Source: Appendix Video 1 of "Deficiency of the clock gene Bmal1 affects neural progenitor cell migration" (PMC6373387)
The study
The authors ask whether loss of the core circadian clock gene Bmal1 changes the migration of mouse neural progenitor cells, in the brain (subventricular zone to olfactory bulb) and in culture, and whether reactive oxygen species are involved.

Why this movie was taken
It is the wild-type (Bmal1+/+) example of the culture migration assay, with no added drug named. Progenitors from the forebrain of newborn mice (P0 to P3) were grown as floating neurospheres, passaged four times, then single neurospheres about 100-150 µm across were seeded on poly-D-lysine in migration medium (without the growth factors EGF and bFGF). Live phase-contrast imaging at 100x magnification, one field, greyscale, no fluorescent marker. One frame every 60 min during the first 24 h after seeding; 25 frames. No clock or scale bar is visible in the frames seen. In the assay, distance is measured from the neurosphere edge to the leading front of cells outside it.

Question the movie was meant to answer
What do wild-type neurospheres and their cells do in the first 24 h after seeding; do cells leave the spheres, and if so when, how far and how fast?

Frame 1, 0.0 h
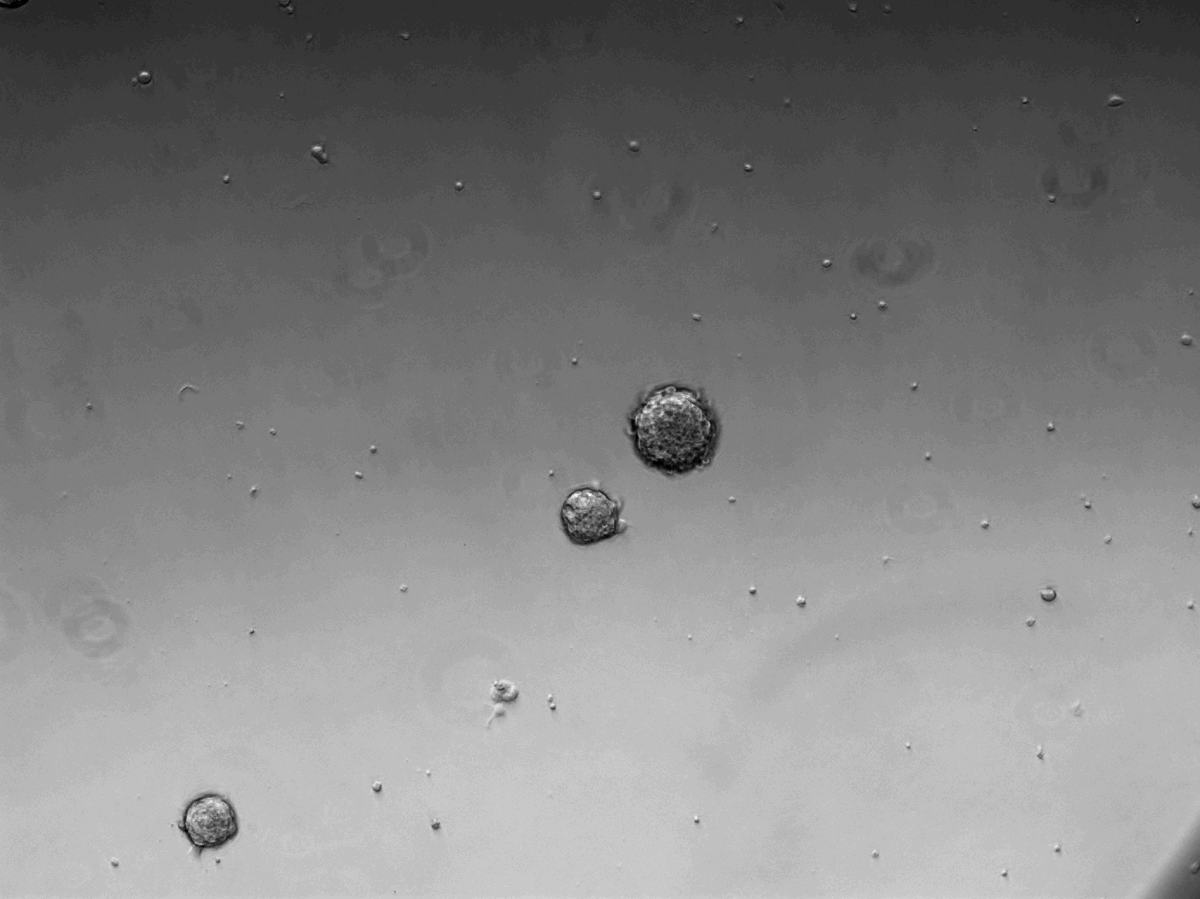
Each neurosphere is a ball of dividing neural stem and progenitor cells, held together by cadherin junctions and self-made matrix and kept proliferating by EGF and bFGF while it floats. Here those growth factors are gone and the floor is poly-D-lysine, a positively charged coat that binds the negatively charged cell surface. In other neurosphere cultures this switch lets rim cells attach, extend actin-driven processes and crawl outward, often along one another, while differentiation begins. It is a simplified stand-in for neuroblasts travelling from the subventricular zone to the olfactory bulb. This wild-type culture sets the normal timing and reach of that exit, against which loss of Bmal1, and any role of reactive oxygen species, can be judged.

At the start, three spheres, one clearly larger, are still compact and round, so cell-cell adhesion still dominates and no migrating front exists: the distance to measure is essentially zero. The larger sphere has a ragged rim of rounded cells and short projections, and its smaller neighbour bears a few on one side, probably early contacts with the substrate. Away from the spheres, a small clump with a short process is probably a few cells already attached; the scattered specks are probably single cells or debris.

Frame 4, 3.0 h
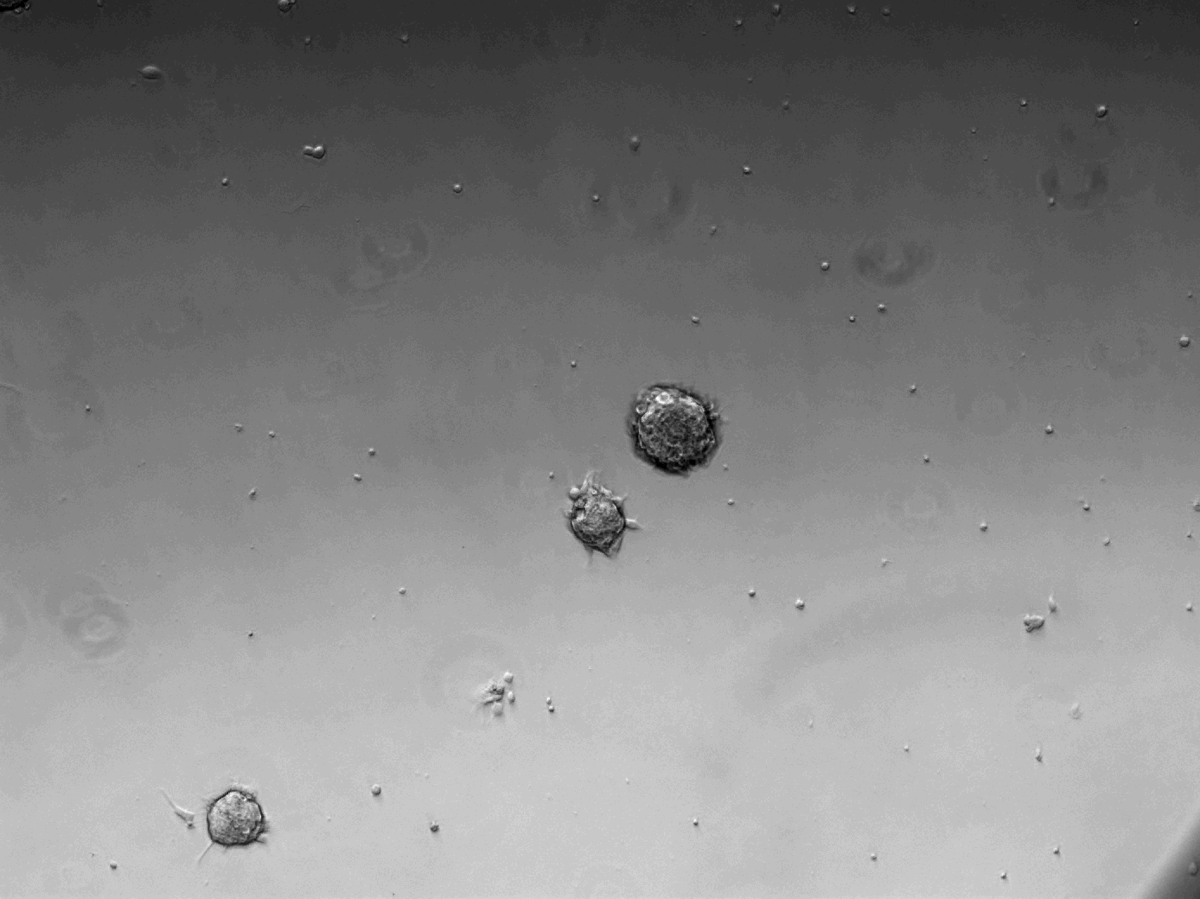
The two smaller spheres are testing the substrate, and only the isolated one has yet let a cell go, so at their rims grip on the floor is starting to compete with cell-cell adhesion. The sphere beside the large one sends out short processes by 1 h, and by 2 to 3 h rounded cell bodies bulge from one side, still attached, while processes splay around the rest. This order, process first and cell body after, fits actin-driven protrusion followed by myosin-driven pulling of the soma, though neither protein is labelled.

The isolated sphere, which put out a forked process by 1 h, now has a cell with a long process lying free beside it. That cell stayed nearly in place from 2 to 3 h while the sphere shifted away, so the gap comes largely from sphere movement, probably because uneven traction drags a loosely anchored ball.

The largest sphere stays compact with only short rim projections, so exit is not synchronous. The small clump is separating into individual cells, and a few lone cells have elongated or moved, supporting the earlier guess that some specks are living cells.

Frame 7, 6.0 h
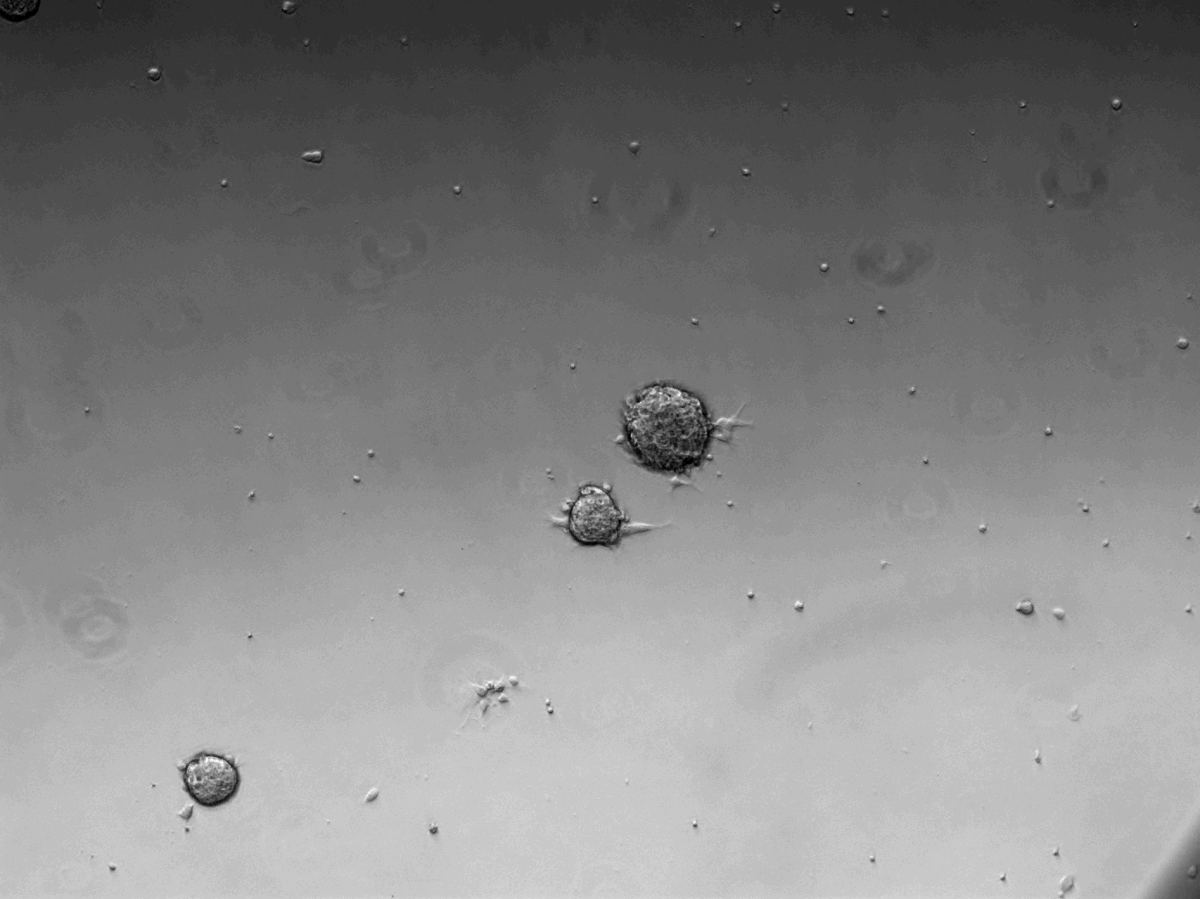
The progenitors are now testing exit from the spheres, and most of it is still reversible, because grip on the substrate and adhesion to neighbours remain closely balanced. In the sphere beside the largest one, the cell bodies bulging at 3 h are drawn back into a smoother outline by 4 h. One cell with a process pointing outward sits clear of this sphere at 4 h, touches it again at 5 h and is no longer separate at 6 h, so it probably rejoined.

Outgrowth persists elsewhere. A process from that same sphere lengthens steadily, and the largest sphere puts out its first from 4 h, branching by 6 h. By 6 h a cell with several processes also lies just off the largest sphere's rim on the side nearer its neighbour, the first body this sphere has let go. Even so, the reach is less than one sphere diameter.

The isolated sphere is linked again to its outlying cell by a process at 4 h, and the gap closes by 6 h. The cell hardly moves while the sphere shifts toward it. Contractile pull along the process may contribute, though weak anchorage alone could allow drift. A nearby round lone cell has elongated, so polarising does not require a sphere.

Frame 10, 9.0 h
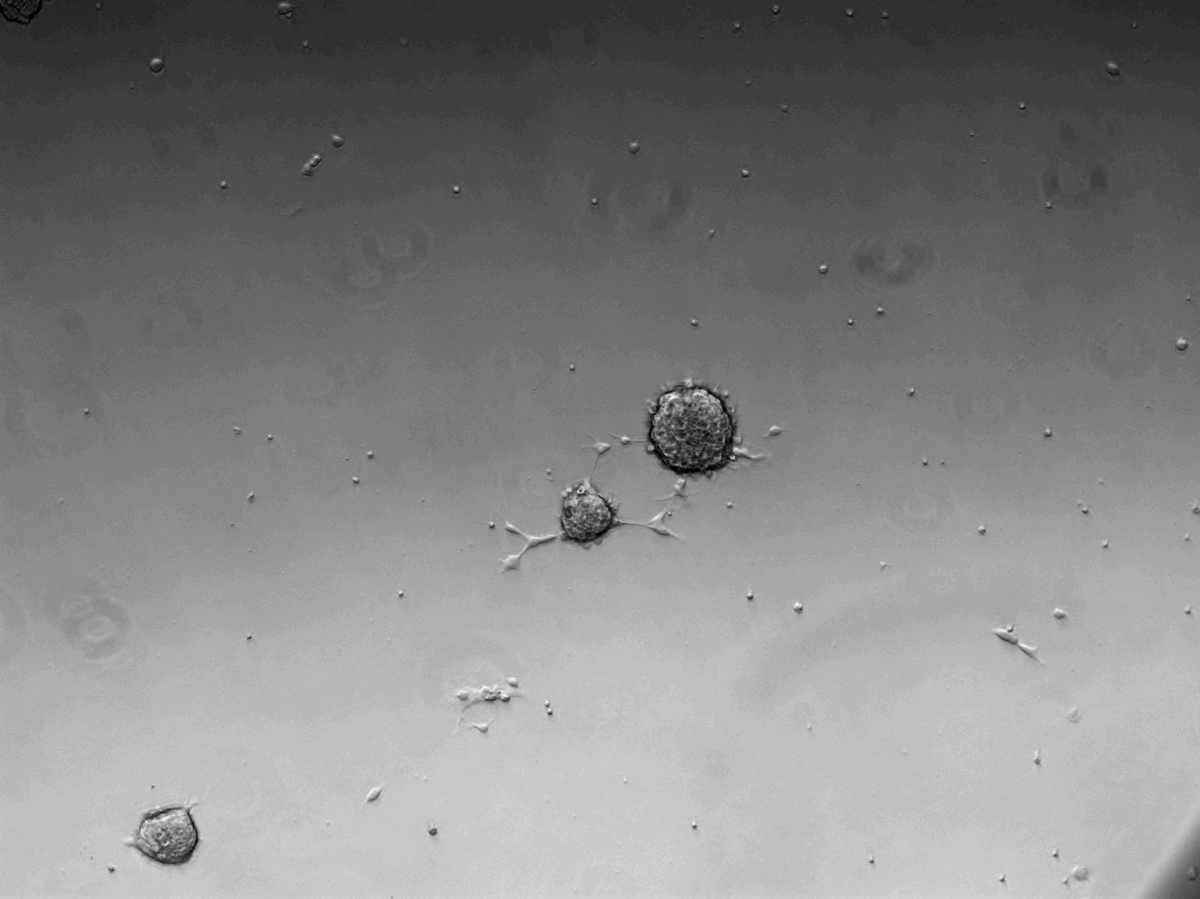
The balance is now tipping toward migration, because cell bodies move outward instead of being drawn back. In the smaller paired sphere, two short processes at 7 h give way to one thick extension at 8 h, which by 9 h splits into two arms carrying cell bodies, still tied to the sphere by a common stalk. On its other side a cell body advances along the long process. Both fronts reach about one sphere diameter, and process-first, soma-second holds. Shared stalks suggest cells follow one another.

The largest sphere sheds another cell by 7 h that moves farther out by 9 h. Cells also leave on the opposite side, where a thin process now links one to the smaller sphere. Part of their gap comes from the sphere itself shifting away.

The isolated sphere drifts over its outlying cell and sits smooth at 7 to 8 h, then slows and turns angular with pointed corners at 9 h, probably re-anchoring under tension. The small clump keeps dispersing, with one cell moving well clear. Two cells that had lain against each other since the start part at 8 h, so this is separation rather than division. A separate tight knot of lone cells opens into two elongated halves at 9 h.

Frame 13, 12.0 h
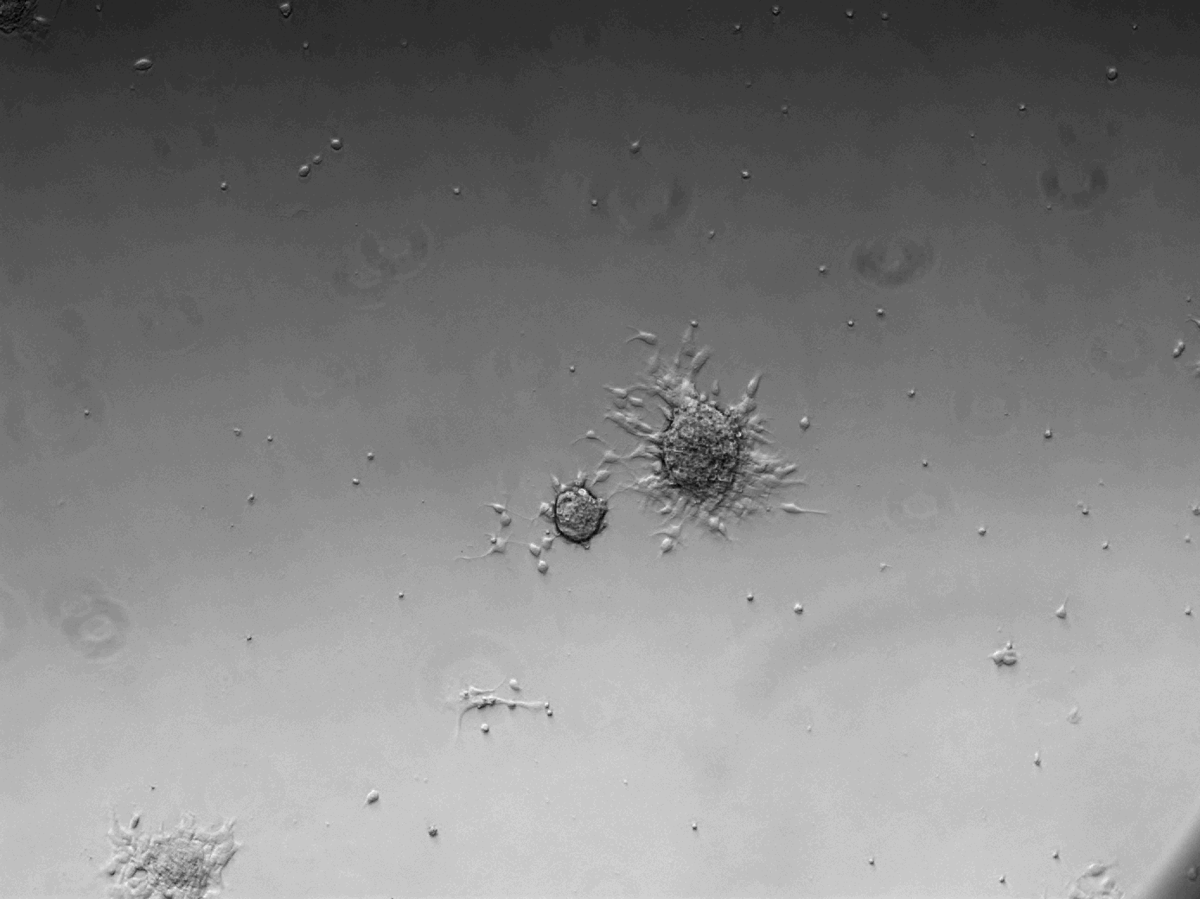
The large sphere now commits to mass migration: one or two leaders per side give way to a radial corona. Outgrowth starts on one side at 10 h and surrounds the sphere by 12 h, with spindle-shaped cells pointing outward. The typical front lies about three quarters of a sphere diameter from the edge and the farthest leaders about one diameter. On the first side the front extends mostly by 11 h, then fills in behind, so later cells probably follow leaders or laid-down matrix. If this sphere began near 150 µm, the front gains roughly 30 µm per hour.

The isolated sphere flattens abruptly between 9 and 10 h, losing its bright, rounded edge and then sprouting radially. This supports my re-anchoring guess: firm grip probably lets its tension spread the ball.

The smaller paired sphere behaves differently. Its stalked arms separate by 11 h, leaving cells outside, while the sphere itself stays compact. The cells stranded on the side nearer the large sphere join that sphere's corona by 12 h. Exit therefore varies between neighbours sharing one medium.

With several small cells already shed, what remains of the small clump stretches out one long process. The lone knot that opened at 9 h stretches apart, rounds up and regroups by 12 h.

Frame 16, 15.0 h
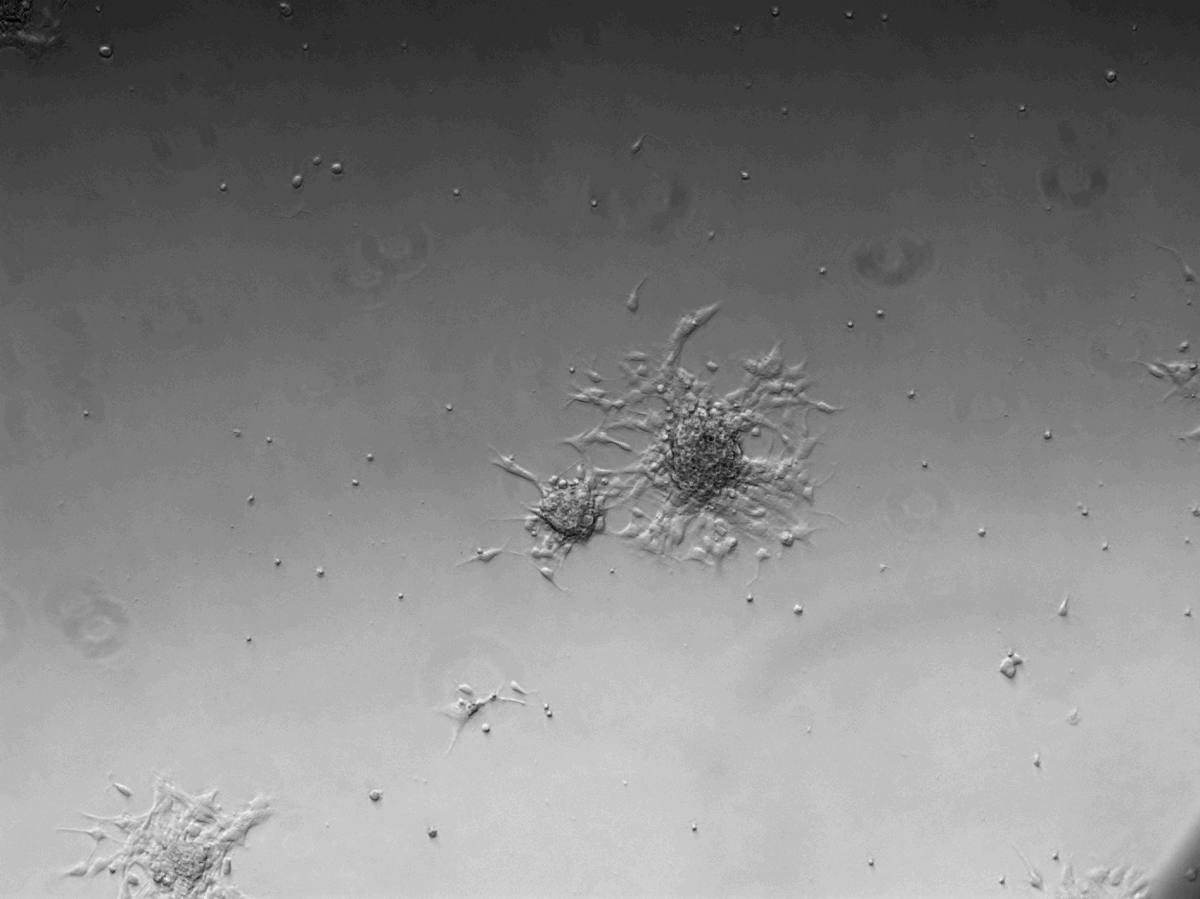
The progenitors now spread outward from all three spheres, so grip on the substrate has won over cell-cell adhesion across the culture. Around the large sphere, the main front reaches about one sphere diameter from the edge. It gains only about 15 to 20 µm per hour if the sphere began near 150 µm, already slower than during the first burst. Its core narrows slightly and loses its sharp edge as flattened cells fill the corona, so the ball is probably feeding its own outgrowth. On one side the cells form a thick, elongated bundle, perhaps crawling along one another. One cell barely moves from 12 to 14 h, then jumps clear of the front by 15 h, covering about 65 µm in that hour on the same scale. Such stop-and-go movement is known in subventricular zone neuroblasts, which average about 80 µm per hour in brain slices [PMC2780296].

The smaller paired sphere extends a thick process at 13 to 14 h, then turns angular and spreads by 15 h, taking nearby outlying cells into its fringe. Its earlier compactness was therefore a delay. The isolated sphere's corona also widens, and one cell lies free beyond it. The small clump instead shortens its long process, so extension remains reversible there.

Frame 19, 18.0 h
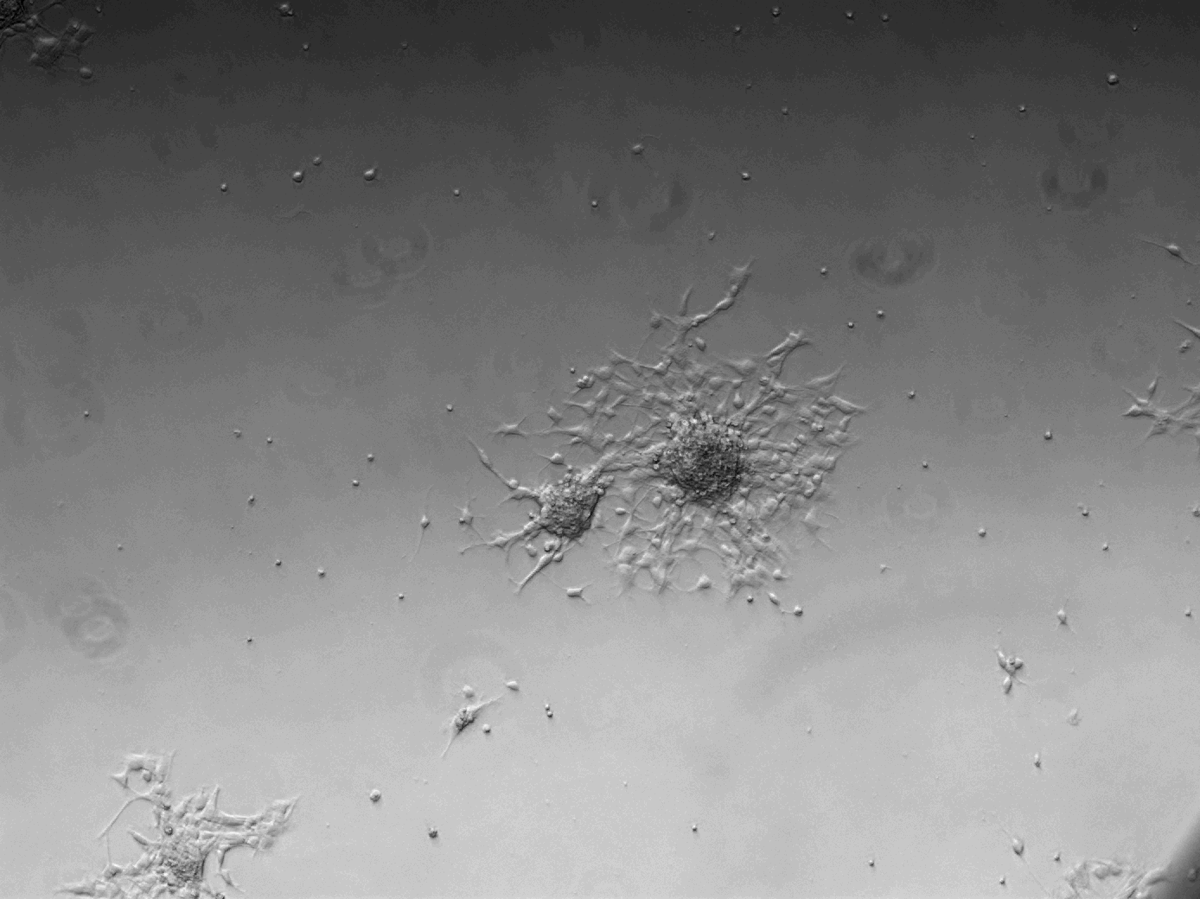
The large sphere's progenitors now spread apart as well as outward, so cell-cell contact is loosening within the corona. Gaps open between spindle-shaped and branched cells. Most of the front gains only about 10 µm per hour on the same rough scale, slower than before, though leaders beside the smaller sphere go faster. The core hardly shrinks, so my earlier narrowing does not continue and the ball still holds a large reserve.

The thick bundle pulls away from its base by 16 h, then stretches into a branched chain of cell bodies linked by thin processes. This supports crawling along one another. The cell that jumped clear turns back toward the fringe by 17 h, so it lacks a fixed outward heading.

The smaller paired sphere, compact again at 16 h, sends out thick arms by 17 h, and a strand of cells bridges it to the large sphere by 18 h. The isolated sphere's corona draws into separate strands. Away from the spheres, the lone knot of cells loosens from 16 h as spindle-shaped bodies slide out of it, so the same shift from clustering to dispersal occurs in a group of only a few cells.

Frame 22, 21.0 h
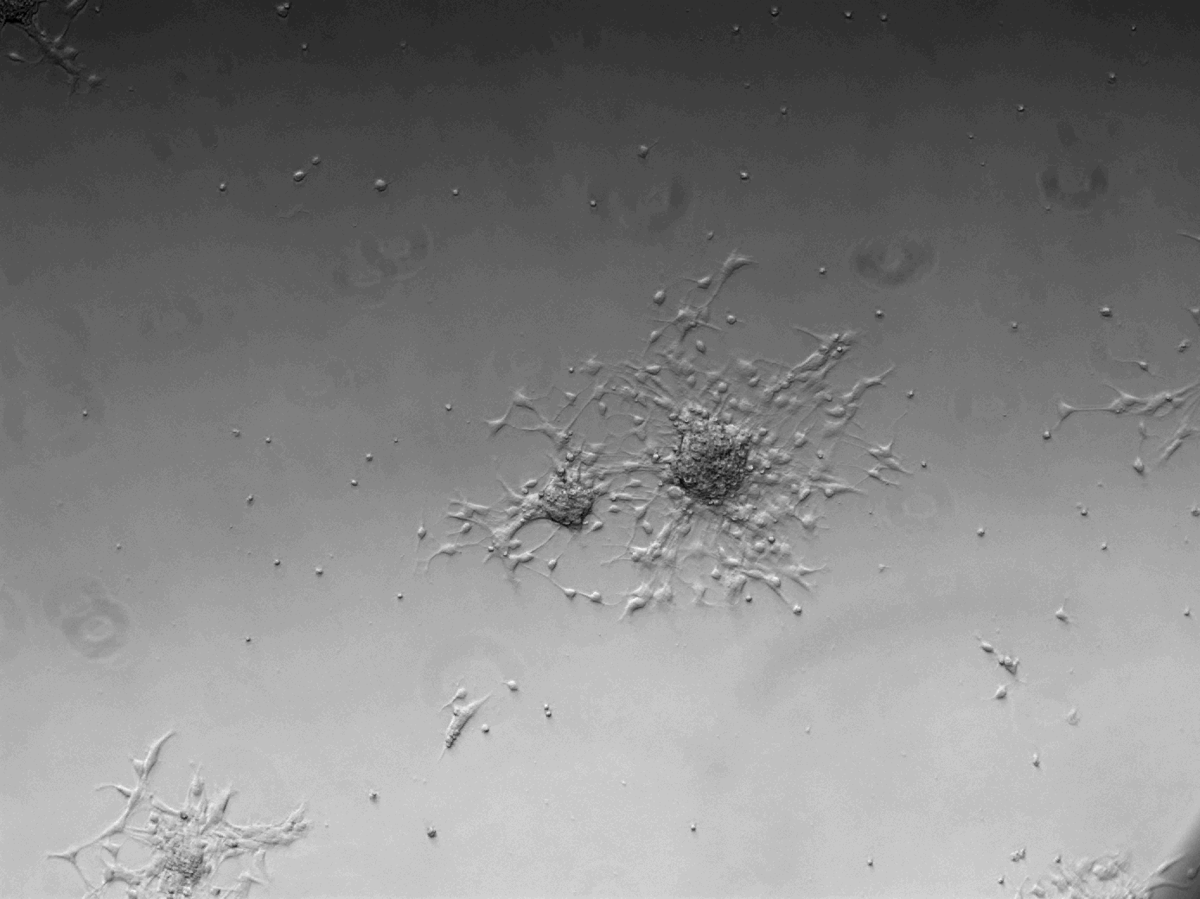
The progenitors now migrate mainly as strands and linked chains, so cell-cell contact is being reorganised along the paths rather than simply lost. Leaders on the large sphere's side away from its neighbour add about half a core diameter in 3 h, while the other fronts gain less. The long branched chain advances to 20 h, then pulls back slightly and thins as rounded bodies part from it. The large core stays about the same size.

The smaller paired sphere draws in one long arm but spreads on other sides, and its dense core shrinks by 21 h. From its fringe a process reaches an outlying cell by 20 h; an hour later a cell body sits farther along it, probably one soma pulled forward. This completes a second chain to the large sphere's corona.

The isolated sphere's looped strand straightens and lengthens. Cells from spheres at or beyond the field edge also advance, so exit is culture-wide. Departure is not always survived: one leader that had left such a sphere shortens its process at 19 h, and by 20 h only a cluster of small granular blebs remains in its place, still there at 21 h. This looks like death by fragmentation, probably apoptosis, though nothing here marks it.

